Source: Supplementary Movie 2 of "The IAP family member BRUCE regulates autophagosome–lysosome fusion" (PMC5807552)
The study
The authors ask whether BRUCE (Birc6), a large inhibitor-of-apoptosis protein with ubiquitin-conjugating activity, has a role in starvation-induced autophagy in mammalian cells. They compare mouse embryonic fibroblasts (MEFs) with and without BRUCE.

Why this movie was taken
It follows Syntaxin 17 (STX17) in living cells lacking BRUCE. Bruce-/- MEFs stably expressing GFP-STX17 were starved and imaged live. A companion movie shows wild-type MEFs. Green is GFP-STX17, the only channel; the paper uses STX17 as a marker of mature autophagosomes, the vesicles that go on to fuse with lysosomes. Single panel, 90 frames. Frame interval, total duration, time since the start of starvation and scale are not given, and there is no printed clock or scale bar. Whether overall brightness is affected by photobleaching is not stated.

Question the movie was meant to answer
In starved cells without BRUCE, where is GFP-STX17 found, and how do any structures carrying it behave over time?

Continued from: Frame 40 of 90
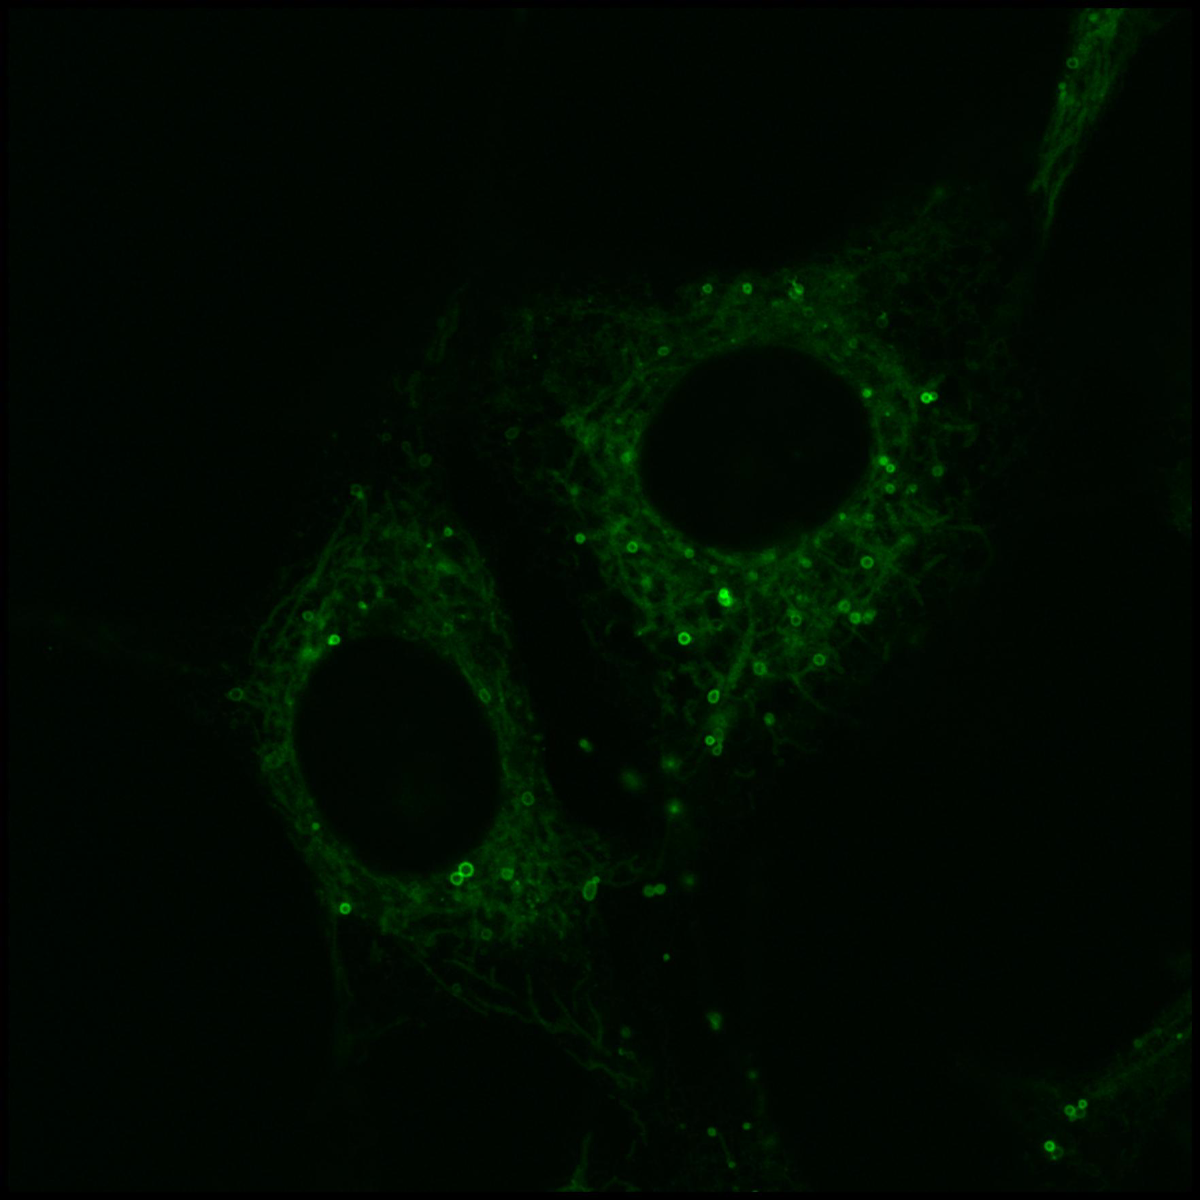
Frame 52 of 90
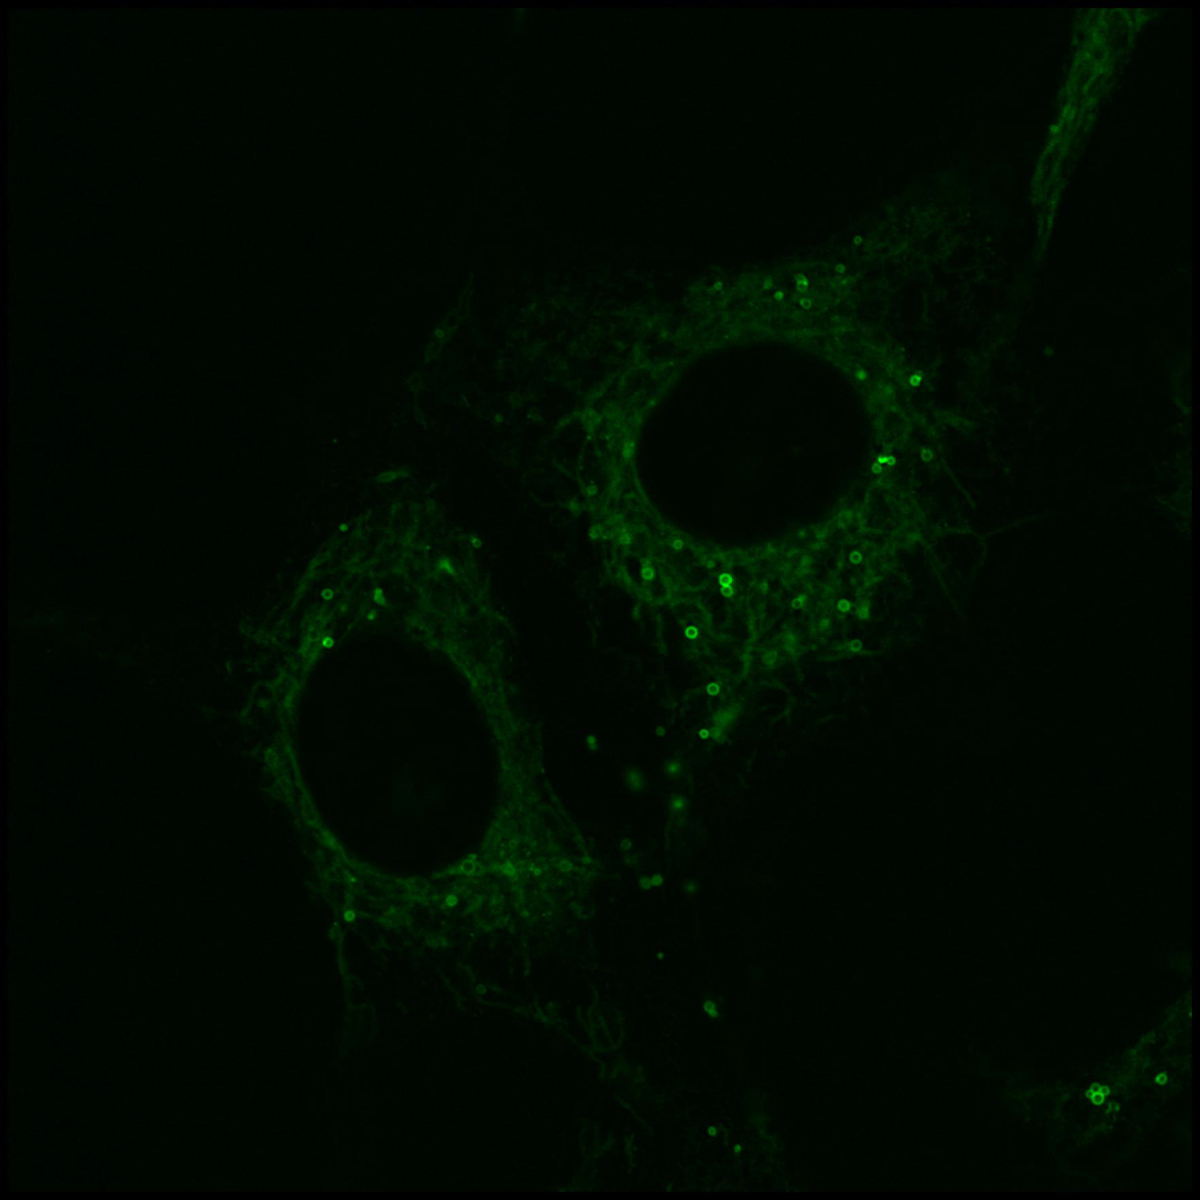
STX17 now appears to leave one of the longest-lived pairs. At the base of the lower cell's nucleus, the smaller of the two touching rings fades first, over frames 42 to 46, and the larger one pales from about frame 49 to 52, leaving faint but still sharp outlines. The network around the pair keeps its relative brightness and detail, so bleaching or a focus shift of that region explains this poorly. Fading in place without a merged vesicle fits STX17 release, perhaps after lysosomal fusion, though no lysosome is labelled.

The upper cell is mixed. The inner-flank ring that had faded to a haze by frame 40 is sharp and bright again at 41, so it had left focus and still carried STX17. A ring among the filaments below the nucleus pales and blurs between frames 46 and 48, while the compact cluster and two rings nearer the lower tip stay strongly labelled. Release, where real, is therefore uneven among neighbours.

In the neighbouring cell at the field's lower edge, labelled vesicles gather into a rosette of about four separate rings, suggesting transport and tethering without fusion to each other. The pale rings that travelled to the upper cell's tip stay clustered there with the small bright ring, their transport apparently finished.

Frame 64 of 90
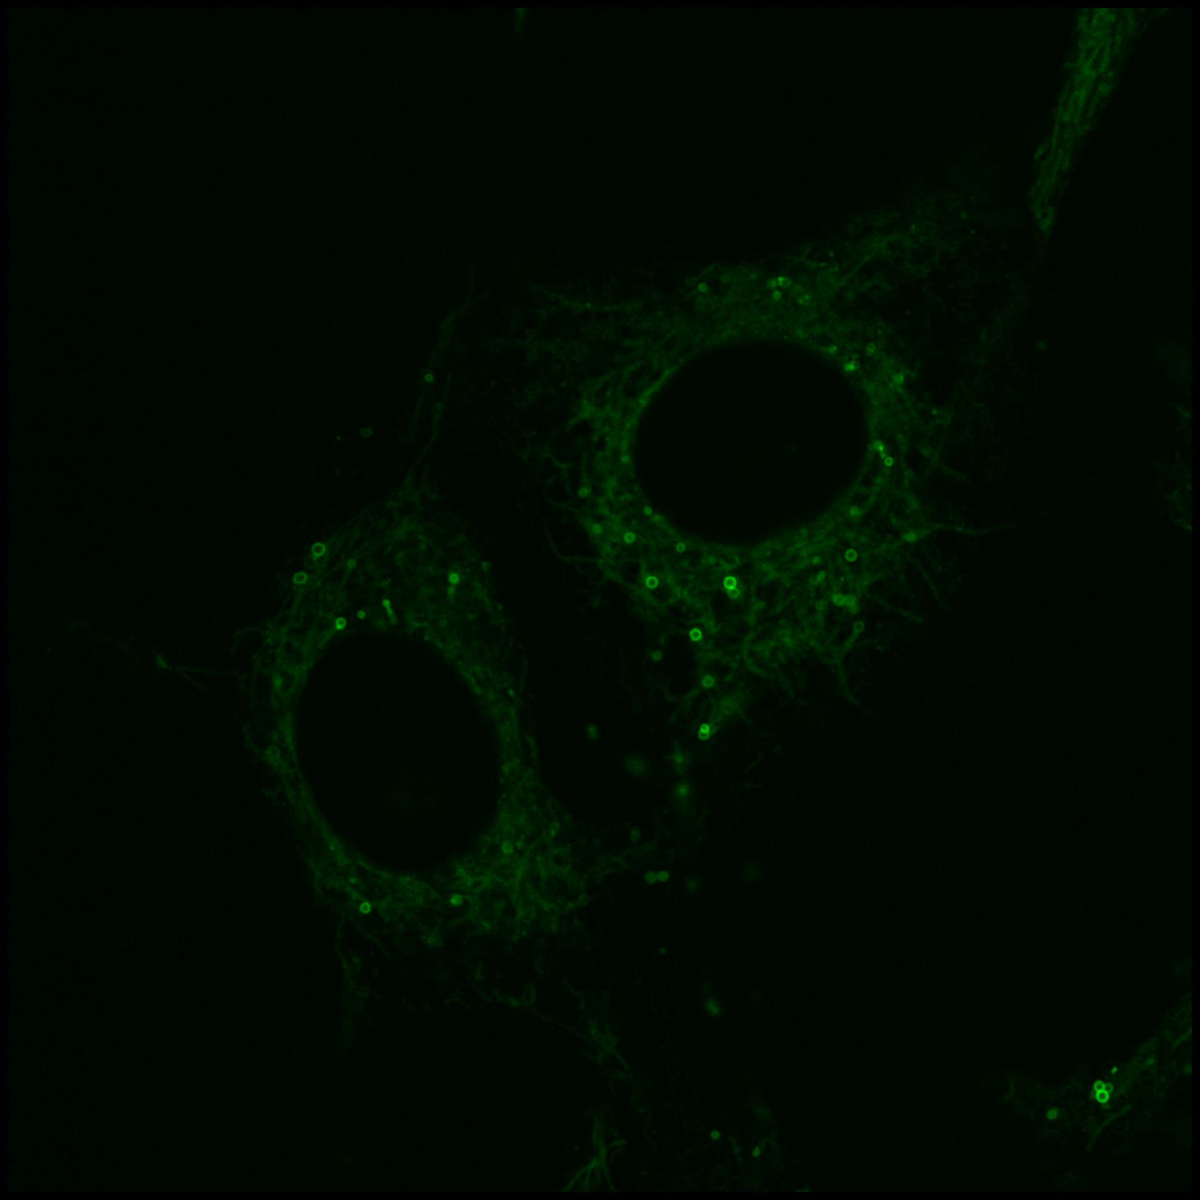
STX17 release remains uneven in these BRUCE-deficient cells. The last pale ring of the pair at the base of the lower cell's nucleus sinks to the level of the surrounding network by about frame 57 and does not brighten again, while the network around it remains clear. That favours STX17 release, without excluding movement to another depth. The compact cluster below the upper nucleus and the ring beside it stay labelled, and another ring to their side becomes clear by about frame 58, perhaps through further recruitment or by rising into focus.

At the lower cell's top, an elongated loop shortens over frames 54 to 60 until it looks like a ring with a small attachment, and a round ring then travels along that cell's shoulder with a small partner still beside it. Probably the same organelle has rounded up, or it has turned end-on; mitochondrial curling is also possible.

The other cell's rosette keeps about four separate rings throughout. Which rings look brightest changes as it turns: four stand out near frame 54, and by 60 two bright rings are flanked by two dim ones. No enlarged vesicle appears, so the group rotates and tilts as a tethered unit without merging.

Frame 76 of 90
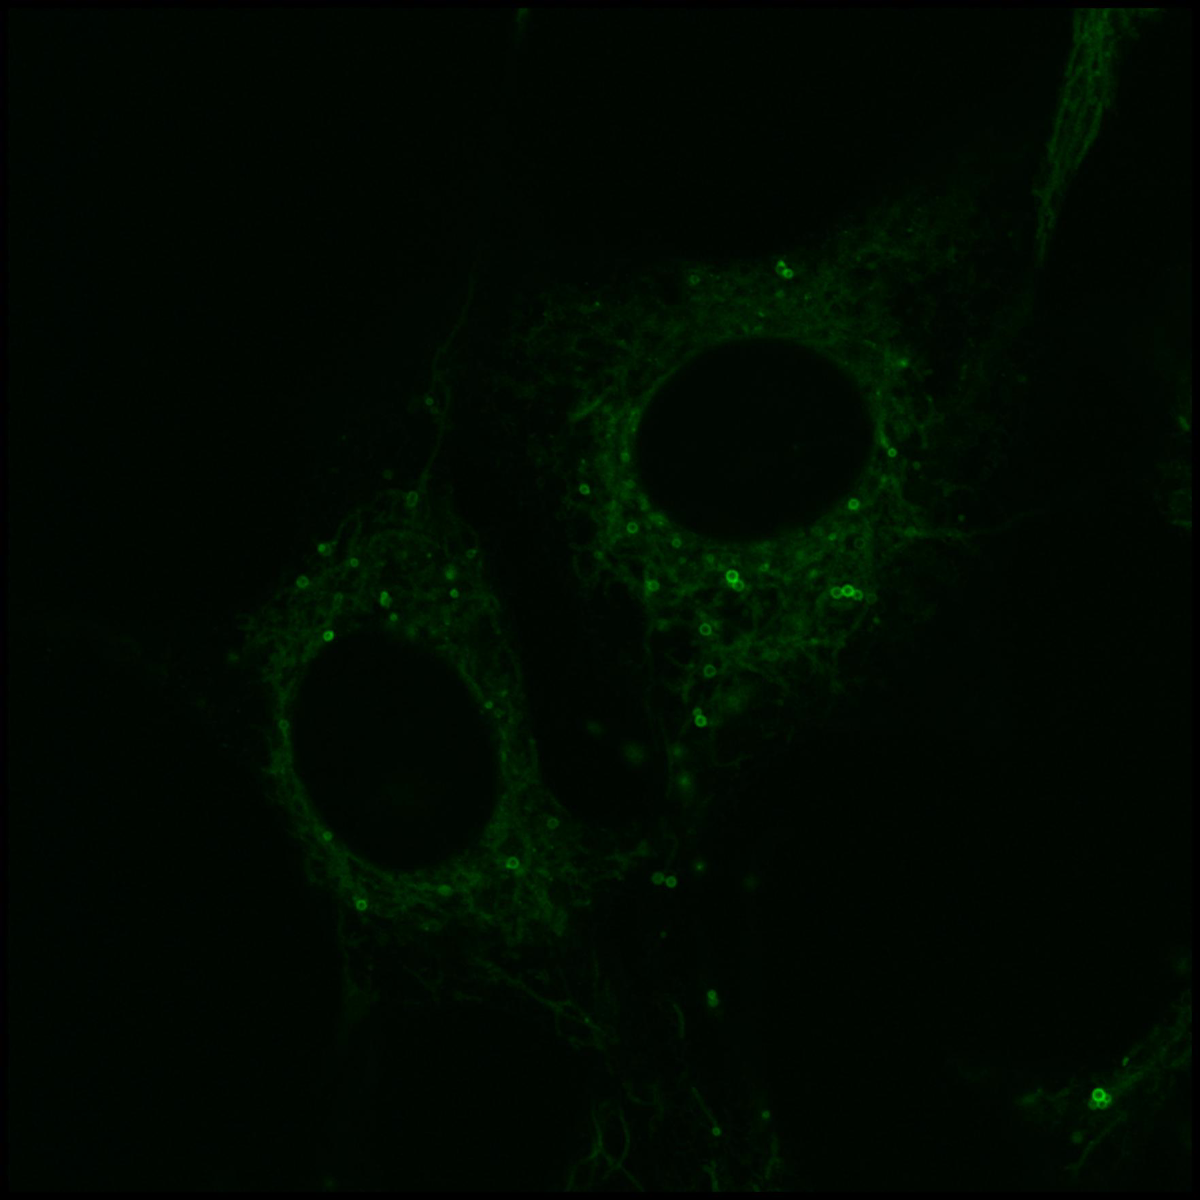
STX17 now declines on single vesicles that stay sharp and in place, which is the clearest sign of release in these cells so far. On the upper cell's outer flank, one ring pales steadily from about frame 66 and is only a faint outline by 76. Beneath the compact cluster, a long-lived ring falls from about nine to six times the network's brightness between frames 65 and 76, its outline still crisp. The brightest ring of the cluster shows no such decline against the same network. Bleaching or a shared focus shift would not pick out single vesicles this way, so STX17 is probably leaving these two, perhaps after lysosomal fusion.

Near the fading outer ring, a bright ring with a blurred partner resolves into two touching rings by frame 70 and a row of three by 76. Since a bright ring was already there, vesicles rising into focus or turning explain this more simply than fresh recruitment.

The compact cluster, now mainly a bright ring with a dimmer partner, stays unmerged. The ring beside it looks soft at frame 76, which suggests defocus. At the cell's upper edge, a small group regroups and shifts outward, probably by motor transport. The neighbouring cell's rosette shows one bright ring with about three dimmer partners, consistent with tilt.

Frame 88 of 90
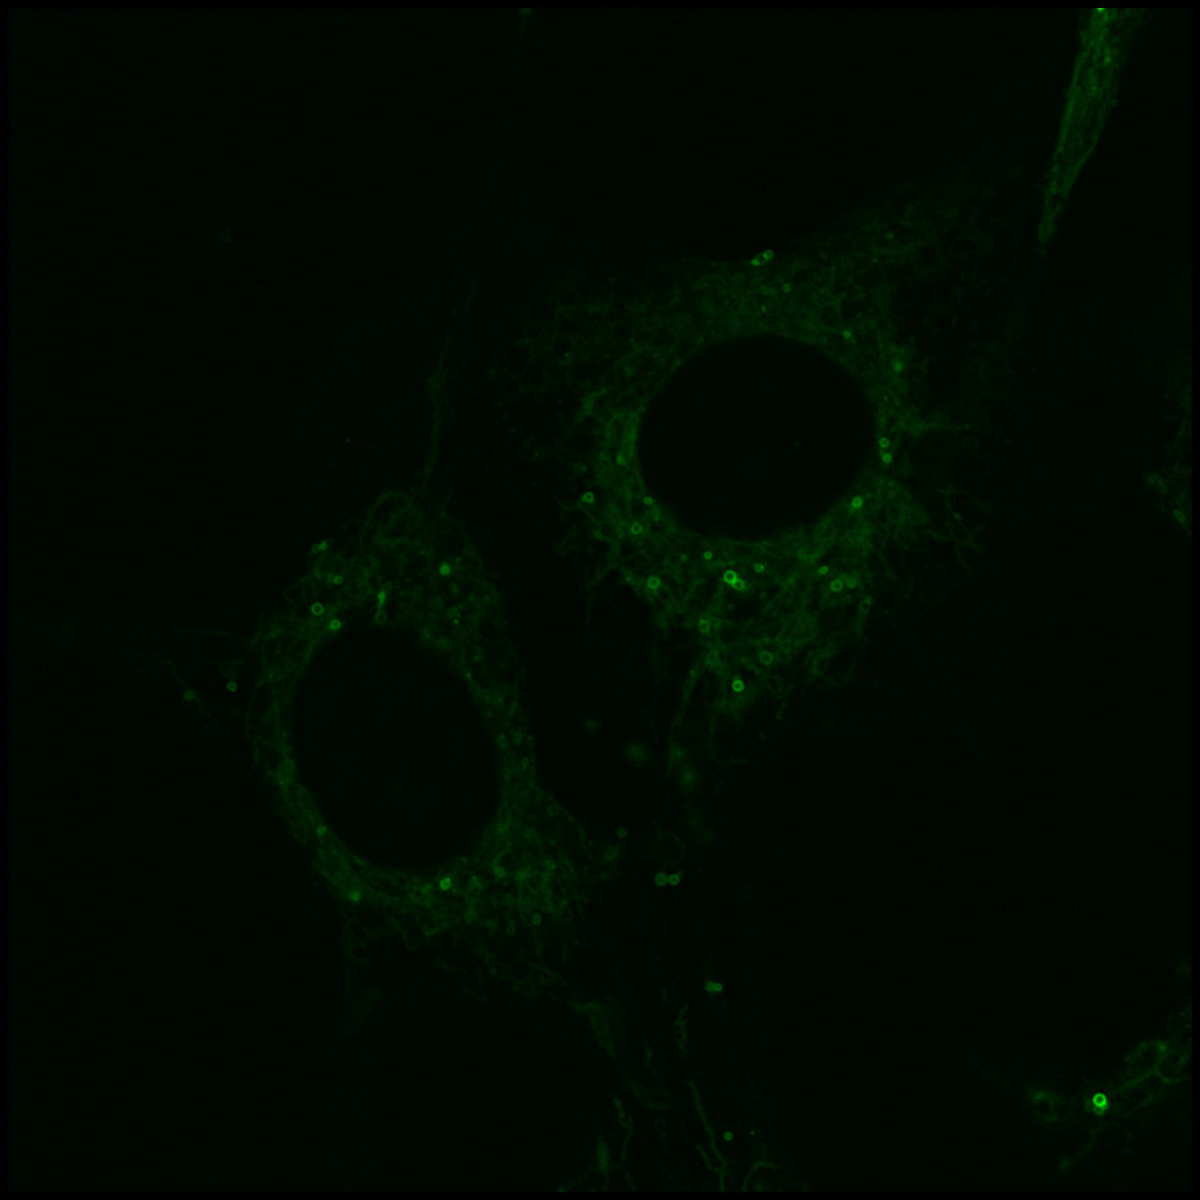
These BRUCE-deficient cells reach the end of the sequence with fewer vesicles holding STX17 brightly: about 20 rings stand well above the network, against about 45 at the start, even after allowing for the network's own dimming. A minority still hold it. The brighter ring of the compact cluster and the dominant ring of the neighbouring cell's rosette stay intense, so STX17 can remain on a vesicle for long stretches here, though whether abnormally long needs the wild-type movie. The ring beneath the cluster remains a faint, crisp outline, fitting lasting loss, whereas the ring beside it blurs around frames 78 to 85 and is sharp again by 86, so it had only left focus.

The row of three on the upper cell's outer flank softens at frame 78, shows one bright ring at 80 and a pair at 82, and ends as one ring with a dim partner. That flicker makes tilt or depth changes the likely cause.

Near the lower tip, a touching pair dims around frame 84 and a single bright ring lies closer to the cell body by 86. It is no larger, so transport, rotation or a different vesicle explains it better than merger. In the lower cell, a ring beneath the nucleus brightens by frame 84 as another nearby pales, possibly recruitment and release.

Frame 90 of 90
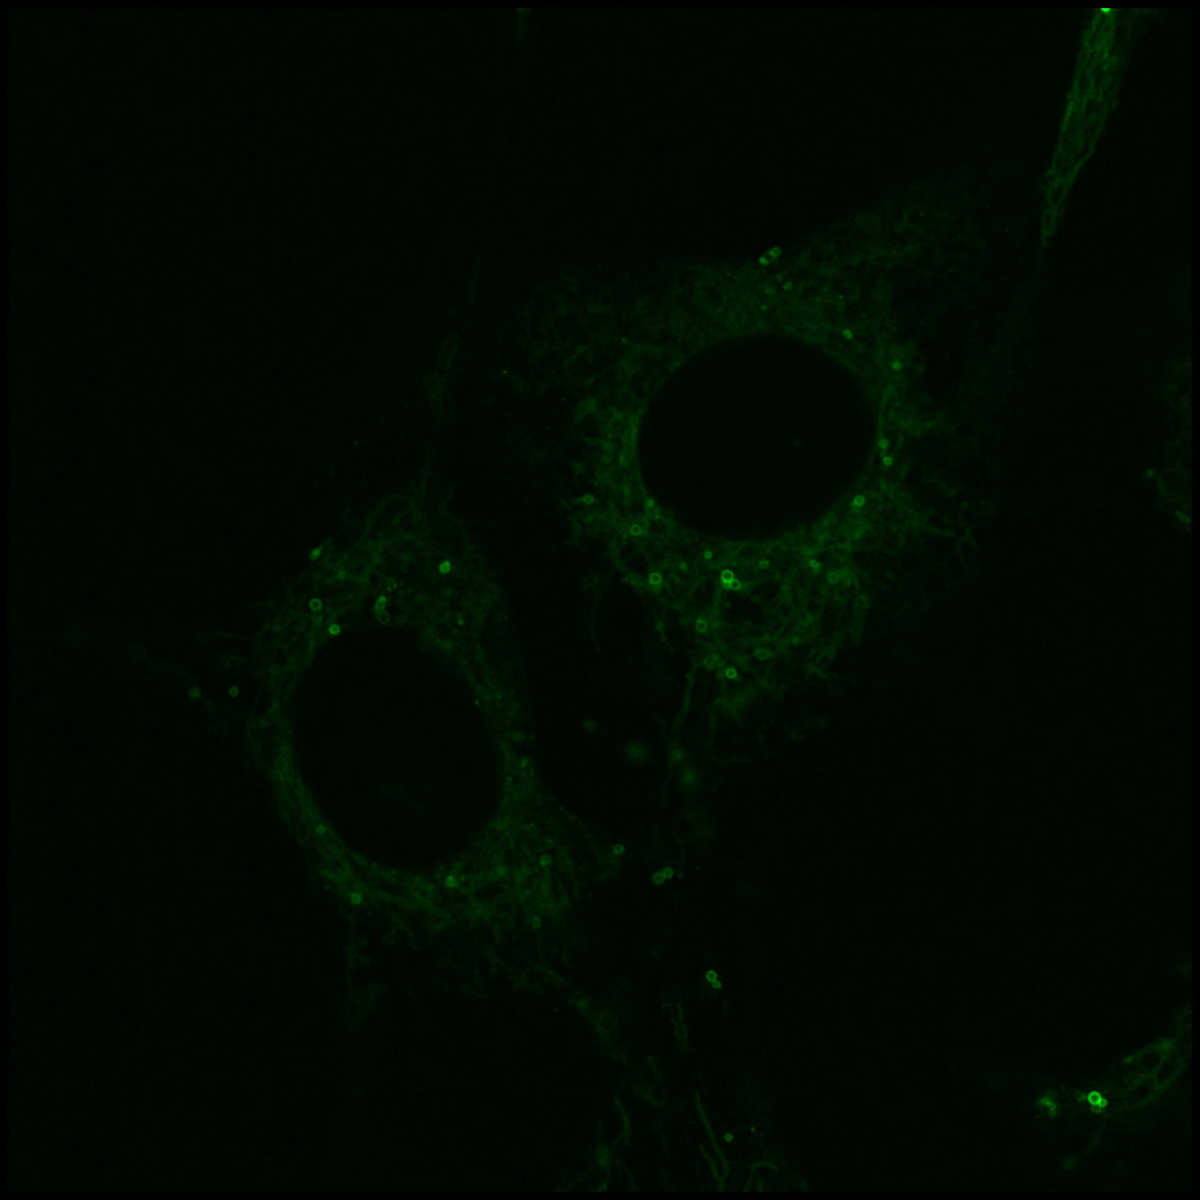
The STX17-positive vesicles keep swivelling around one another without joining in these last intervals. Near the upper cell's lower tip, the single bright ring of frame 88 shows as a touching pair at 89 and one ring again at 90, slightly nearer the cell body. That supports overlap or rotation over merger. The doublet between the cells also tilts with both outlines intact, and a dim partner in the neighbouring cell's rosette brightens beside the dominant ring, so tilt probably explains much of that rosette's changing look.

The compact cluster remains strongly labelled, while a ring on each of the upper cell's flanks pales, too briefly to call release.

Overall, STX17 reaches vesicles without BRUCE and lingers on a few for most of the sequence, but bright rings become fewer and some fade in place, so release is not abolished. Slowed or inefficient autophagosome–lysosome fusion, with recruitment intact, remains possible; normal turnover is possible too. Unlabelled lysosomes, the unknown time scale and the separate wild-type movie prevent a choice between them here.

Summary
Starved cells enclose cytoplasm in autophagosomes. From other work, STX17 joins them around closure (PMC11152571), helps drive lysosomal fusion, and is later retrieved from autolysosomes (PMC10968809). In these cells, identified as lacking BRUCE, GFP-STX17 labels a threadlike network, probably mitochondria with ER, and dozens of bright rings at frame 1, so recruitment works. Times are frame numbers only.

Rings touch, turn and travel, but none clearly merges with another. A compact cluster beneath the upper nucleus appears to persist from frame 1 to 90, thinning to a bright ring and a dimmer partner. Some vesicles fade in place with sharp outlines, as expected if STX17 leaves: a pair at the base of the lower nucleus (frames 42 to 57), a ring on the upper cell's outer flank (66 to 76) and one beneath the compact cluster (65 to 78). Other dimmings are only blur; a ring on the upper cell's inner flank hazes at frames 38 to 40 and is bright again at 41. Network signal halves smoothly while its fine detail persists, which suggests bleaching. Measured against that network, bright rings still fall from about 45 to 20.

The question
GFP-STX17 is found on a perinuclear network and on ring-shaped vesicles, probably mature autophagosomes, near the nucleus and in extensions. Some rings persist for most of the movie while moving or sitting in contact, but others fade, so they are not all held indefinitely.

The movie answers location clearly (frames 1, 19 and 40) and behaviour partly. It does not show that losing BRUCE slows lysosomal fusion: lysosomes are unlabelled and the frame interval is unknown. The companion wild-type movie also shows bright STX17 rings, and there they become more numerous. Rings are followed for fewer frames in wild type (one track of 30 frames or more, against 17 here), but the wild-type network changes as much in one frame as this one does in about four or five. Its interval may be longer or its cells more active, so the durations cannot be compared directly. Published work also disagrees: one line reports that BRUCE binds STX17 and promotes fusion (reviewed in PMC7001279), while another found no fusion defect in BIRC6-knockout cells (PMC6863627).

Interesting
First, vesicles stay paired without merging. The doublet between the two main cells, traceable from frame 1 to 90, keeps two outlines while turning, and the neighbouring cell's rosette of about four rings rotates as a unit. Tethers or a shared cytoskeletal track could hold them. The pairing is fairly certain, its cause is not. Volume imaging with tether depletion or microtubule disruption, in both genotypes, would test this.

Second, neighbouring vesicles differ in how long they keep STX17: the ring beneath the compact cluster fades while the cluster's brightest ring holds. They may differ in age or lysosome contact. I am fairly confident of the difference, not of its cause. Track them in three dimensions with a lysosomal marker and an inner-membrane or acidity reporter.

Third, the cell extension at the field's upper edge holds several rings at frame 1 but few by frame 76, although its tubules remain clear. Its autophagosomes may have moved out of view, or STX17 may have left them. Confidence is low, since the extension is cut off by the field. Wider imaging with LC3 and mitochondrial markers would separate these possibilities.

